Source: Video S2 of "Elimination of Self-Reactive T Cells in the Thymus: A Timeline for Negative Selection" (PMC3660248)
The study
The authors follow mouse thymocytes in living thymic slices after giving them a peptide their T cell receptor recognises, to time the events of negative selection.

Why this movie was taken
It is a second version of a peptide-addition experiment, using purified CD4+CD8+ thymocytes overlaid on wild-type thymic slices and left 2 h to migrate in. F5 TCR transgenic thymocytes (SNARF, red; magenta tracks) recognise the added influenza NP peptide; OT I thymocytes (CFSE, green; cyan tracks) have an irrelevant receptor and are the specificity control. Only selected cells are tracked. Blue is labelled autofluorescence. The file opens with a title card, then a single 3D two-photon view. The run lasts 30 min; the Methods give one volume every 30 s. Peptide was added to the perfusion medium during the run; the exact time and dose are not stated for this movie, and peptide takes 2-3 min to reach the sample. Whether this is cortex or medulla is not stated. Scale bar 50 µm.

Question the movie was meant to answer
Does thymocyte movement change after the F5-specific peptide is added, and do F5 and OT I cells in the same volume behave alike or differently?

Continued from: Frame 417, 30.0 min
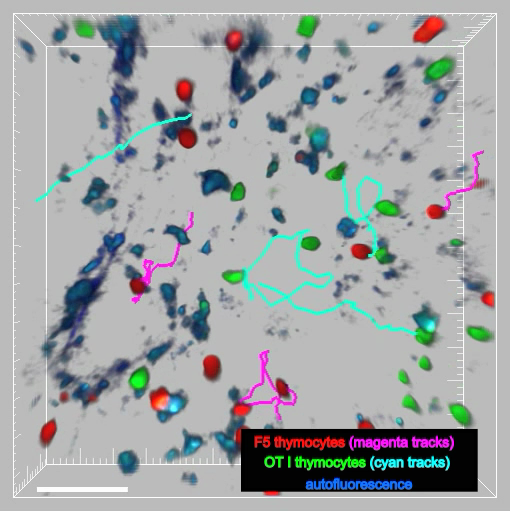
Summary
Thymocytes crawl through the thymic stroma scanning peptide–MHC. Strong receptor recognition can convert scanning into a stop, an early step of negative selection. Before peptide, F5 and OT I thymocytes both mixed brisk crawling with pauses lasting minutes, the F5 cells being slightly slower. From 9.5 to 16.4 min the three tracked F5 cells each advanced roughly 25–30 µm net.

The caption marks peptide addition at 16.4 min. The label clock includes the title card; counting volumes at 30 s each, the caption comes 14 min into the run and 15.5 min before its end. F5 cells that were moving at addition stopped one by one about 2.5–5 min later, starting at 18.6 min, and most were nearly still by 21.2 min. Median net F5 speed between notes fell from about 3–5 to 1–1.5 µm/min, and stayed there to 30.0 min. The same three tracked cells then shifted only about 3–10 µm net in 8 min, the same length of time as before. OT I cells stayed at about 4–8 µm/min, some covering 20–40 µm between notes. The likely sequence is NP loading onto H-2Db in the slice (F5 sees NP on this molecule, PMC2275926), F5 receptor signalling and loss of migration. No signalling was measured here and no death was visible.

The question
Yes: F5 thymocytes lose most of their displacement after NP addition, while OT I thymocytes in the same volume remain motile. The two populations behave broadly alike before addition and differently from about 21 min. Comparing 9.5–16.4 min with 22.9–30.0 min shows this best. Over 4 min the median F5 cell moved about 10 µm before addition and 5 µm once arrest set in, against about 14 µm both times for OT I. Two F5 cells near the top go from about 10 µm/min to almost none. OT I cells passing or leaving stationary F5 cells at 22.9–28.6 min argue against crowding or general tissue failure.

The movie answers clearly for this volume, but only partly for mechanism. Cells are few, movement is measured in projection, some F5 cells keep moving, some OT I cells pause, and there is no no-peptide or OVA-peptide run. In companion Video S1 (cortex), F5 cells likewise stop while polyclonal thymocytes keep moving. Videos S3 and S4 show F5 calcium rising around the time of the stop, but ERK activity also restrains double-positive thymocyte motility (PMC6277225), so calcium need not act alone.

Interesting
1. Arrested F5 cells are not frozen. The one right of centre repeatedly stretches and rounds, and the one near the strand wanders within its old path. Signalling may block productive crawling without rigid anchoring. Confidence is moderate; simultaneous calcium and F-actin imaging, with calcium buffering or ERK inhibition, would test it.

2. F5 cells stop at scattered sites, many without an obvious autofluorescent partner. Many cell types, perhaps even thymocytes, may present the added peptide. Confidence is low to moderate because most stroma is invisible here. Slices with labelled dendritic, epithelial and macrophage cells, or lacking H-2Db in selected compartments, would identify the presenters.

3. Arrest is staggered and uneven: stops spread over minutes, and two F5 cells toward the edge creep again at 24.7 min after being nearly still. Receptor level, maturation stage or local peptide supply may set each cell's threshold. In the companion calcium movies the response looks nearly synchronous at 1 µM peptide and more gradual at 100 pM, which points to peptide supply, but the dose here is not stated. Confidence is low, since single cells also pause and restart before peptide. Peptide titration with calcium reporters and receptor staining in individually tracked cells would separate these explanations.

